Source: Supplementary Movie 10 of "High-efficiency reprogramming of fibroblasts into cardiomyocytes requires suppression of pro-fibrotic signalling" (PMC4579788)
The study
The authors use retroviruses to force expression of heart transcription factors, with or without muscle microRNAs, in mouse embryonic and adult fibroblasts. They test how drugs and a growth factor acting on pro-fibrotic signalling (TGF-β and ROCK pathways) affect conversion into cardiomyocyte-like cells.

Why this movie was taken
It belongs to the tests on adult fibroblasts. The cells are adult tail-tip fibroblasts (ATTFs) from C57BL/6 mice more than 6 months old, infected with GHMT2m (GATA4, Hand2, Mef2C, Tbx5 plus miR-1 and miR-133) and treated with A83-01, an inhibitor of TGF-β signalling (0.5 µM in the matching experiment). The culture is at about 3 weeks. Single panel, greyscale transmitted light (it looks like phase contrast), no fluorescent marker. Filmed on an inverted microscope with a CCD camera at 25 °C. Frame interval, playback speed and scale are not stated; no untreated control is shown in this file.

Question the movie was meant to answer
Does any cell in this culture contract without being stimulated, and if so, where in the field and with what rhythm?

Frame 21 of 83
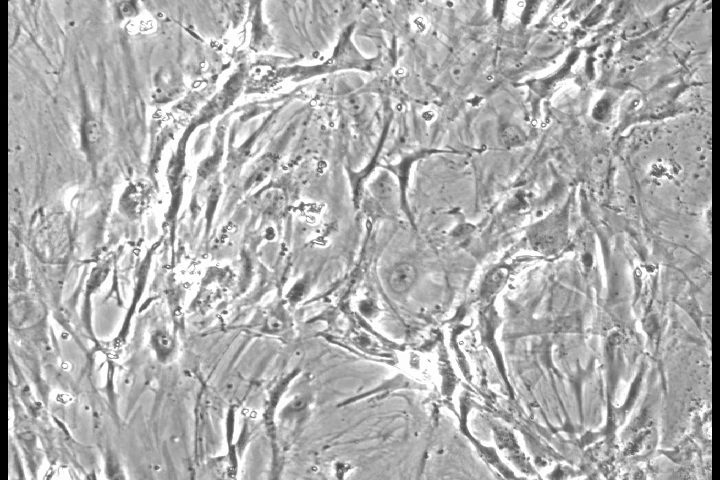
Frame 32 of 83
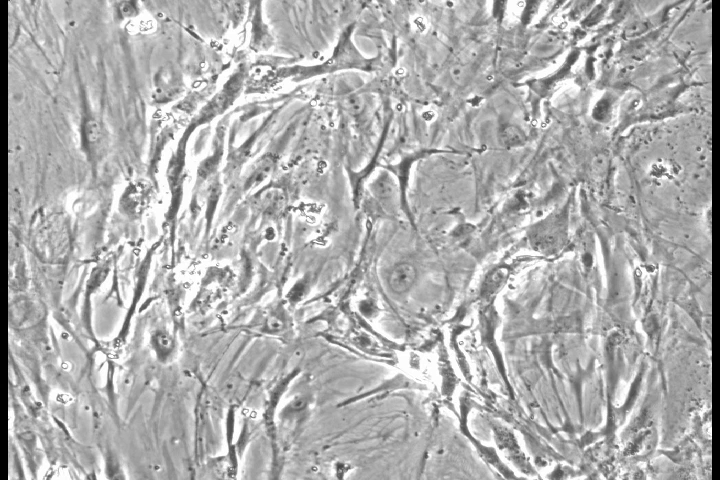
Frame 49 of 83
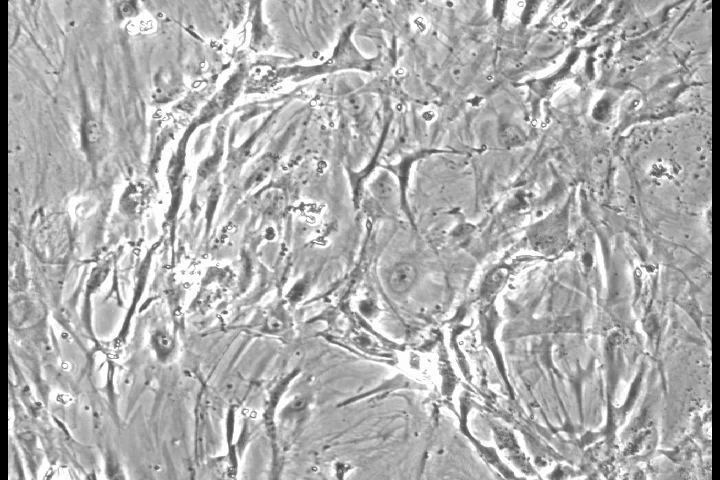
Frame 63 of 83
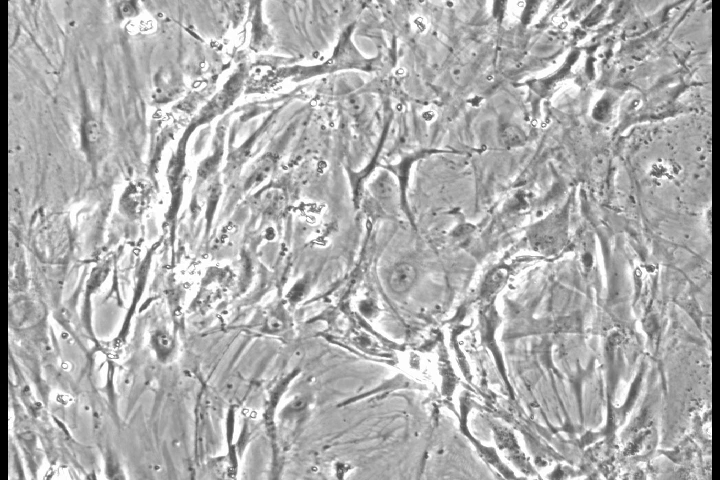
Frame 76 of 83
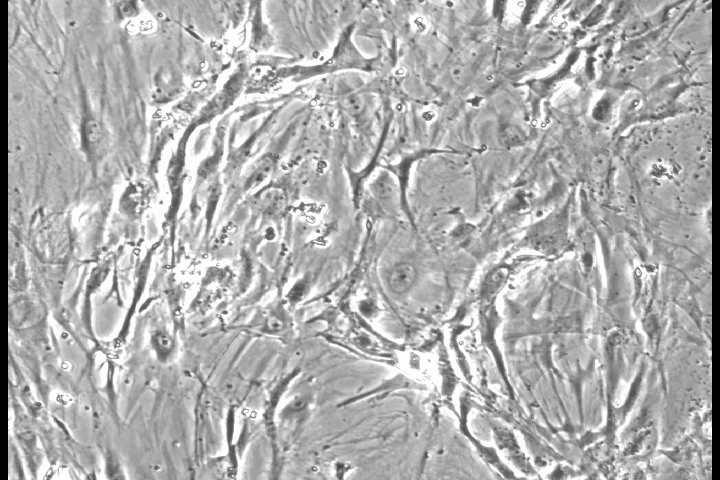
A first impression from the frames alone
A burst of contractions crosses several sites in order, in a culture that is otherwise only sporadically active. Frame-by-frame notes place most of the strong pulls in one short window: junction cells near 37 and 40, the curved cell's upper end at 44, the junction strand at 45 and the long strand near 51. The spaced contact sheets cannot confirm this order, because the shifts are so small. If the order is real, touching cells may share activation through gap junctions, or one pull may stretch-activate the next cell (inference). A medium-wide trigger such as a mechanical disturbance or diffusing ATP could also reach the long strand, which is not in contact. Chance overlap of independent irregular cells remains the simplest rival, because earlier pulls did not follow this order.

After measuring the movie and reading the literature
Reprogrammed heart-like cells twitch without fixed order
In one movie, five patches of reprogrammed mouse skin-derived cells twitch irregularly, and although most make their strongest pull in the same short stretch, no order repeats and neighbours tugging on each other explains part of the apparent relay.

The tests that would name a cause (calcium dye, gap-junction blocker, apyrase, long recording) cannot be run on this file, so mechanism is untested.

What is seen is clear. Adult tail-tip fibroblasts pushed towards a heart fate twitch at five tissue sites in this one field. Tracking all 83 frames confirms the first reader's pulls: junction spindles at 37 and 40, curved cell at 44, strand at 45, long strand at 51, by 0.3-0.9 pixel against about 0.03 or less in control boxes. Drift, brightness and compression do not make them.

The claim of an ordered burst in a sporadic culture does not hold. The same sites also pull at 14-15, 18, 25-28, 62-64 and 76-79. Only 6 of 17 main events fall in frames 35-56, where 4.5 are expected, and shifted trains cluster as much. The junction precedes the curved cell in two of three shared episodes and follows it in one. The complete sequence occurs once, and the map of peak times shows no front.

Part of the apparent relay is tugging. At frame 14 the strand slides left with the junction, a drag; at 45 it converges from both sides, an active shortening. The junction core moves left at 37 and right at 44, following whichever neighbour shortens.

Three results go against simple independence. Curved cell and strand coincide in 3 of 4 curved-cell pulls (p=0.012, or 0.12 after correction for ten pairs), although the strand is only dragged in one of these and unclear in another. The strongest pulls are concentrated: 5 of 5 hand-drawn sites move fastest in frames 35-52 (p=0.008), and data-driven sites give p 0.005-0.14. Some site is moving in 19 of 22 frames of the window against 26 of 61 outside. These tests were chosen after seeing the data; taken as one unit, the junction peaks at 14, and 0 of 3 other movies show the pattern. The other nine pairs show no excess coincidence.

The paper uses this movie only to show spontaneous beating; Fig. 7 counts cells, Fig. 6 shows connexin-43 and single-cell traces, and Supplementary Fig. 9 is qPCR. The nearest paper opened, PMC6382796, already told neighbouring tail-tip iCMs apart by differing beating frequency.

My reading, at about 65%, is irregular beating without fixed order plus mechanical dragging. Coupling of the curved cell and strand is possible and untested. This applies to this field, not to such cultures in general.

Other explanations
1. Gap-junction coupling of some neighbours (about 15%). For: curved cell and strand start within one frame of each other (43, 44) and coincide in 3 of 4 pulls; the paper shows connexin-43 between iCMs on day 14, though not in this field. Against: the strand pulls without the curved cell at 25 and 28, the curved cell without the strand at 76; 9 of 10 pairs show no excess. It does not explain an 8-frame wait after the junction's onset at 35, but without a frame interval no speed can be given.
2. Mechanical recruitment (stretch activates the next cell; about 10%). For: neighbours are visibly tugged. Against: the junction's pull at 14 drags the strand and is followed only by a weak curved-cell pull. It cannot easily reach the long strand, since boxes between stay quiet (c4 and c6).
3. Field-wide trigger such as ATP or medium movement (about 8%). For: strongest pulls in 5 of 5 sites within frames 35-52; a flickering spot at bottom left also moves fastest at 43-53. Against: no global jolt; drifting debris moves as fast at 10, 14, 18 and 31 as at 43-45. ATP is untestable here.
4. Artefact (about 2%): control boxes quiet, pulls smooth over several frames and retained without a fixed reference.

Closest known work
PMC4579788 (opened, passages): same movie; spontaneous beating and Cx43, no timing between cells.
Nearest: PMC6382796 (opened, passages): GHMT tail-tip-fibroblast iCMs; individual beating cells were identified partly by differences in beating frequency, so neighbours beating at different rates is known in this cell type. Left as new: only a displacement map of one field and one unexplained concentration of strong pulls.
PMC6800441 (opened): counts beating loci of GHMT iCMs; no timing in passages read.
PMC517946 (opened): touching native rat myocytes first beat independently, then synchronise by 90 min.
PMC3123623 (opened): myocytes joined through fibroblasts conduct slowly and lose and regain synchrony; native cells on a chip.
PMC8178324 (opened): isolated myocytes have widely scattered beat intervals.
PMC5059139 (opened): asynchronous calcium oscillations in the embryonic cardiac crescent; calcium before contraction.
PMC9541716 (opened): force generation adds complexity to spontaneous activity of myocyte monolayers.
PMC2919844: not available.

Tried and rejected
Missing and not runnable here: calcium dye, gap-junction blocker, apyrase, a longer recording of this field.
Energy-weighted 22-frame test: borderline (p 0.04-0.10). Event-count and distinct-site tests: no clustering. Largest pull with hand-drawn boxes p=0.004, weakened by data-driven sites. Reference-free motion test run to see whether the fixed reference image favoured mid-movie frames: it did not remove the concentration, so that artefact is rejected. Lower column at 50 with long strand at 51: 1 coincidence, p=0.18. My first claim that the sites are largely independent was narrowed after the curved-cell/strand pair came out at 3 of 4. Progression within Movie 3 and synchronous calcium flashes in a central patch of Movie 7 were seen but not pursued.

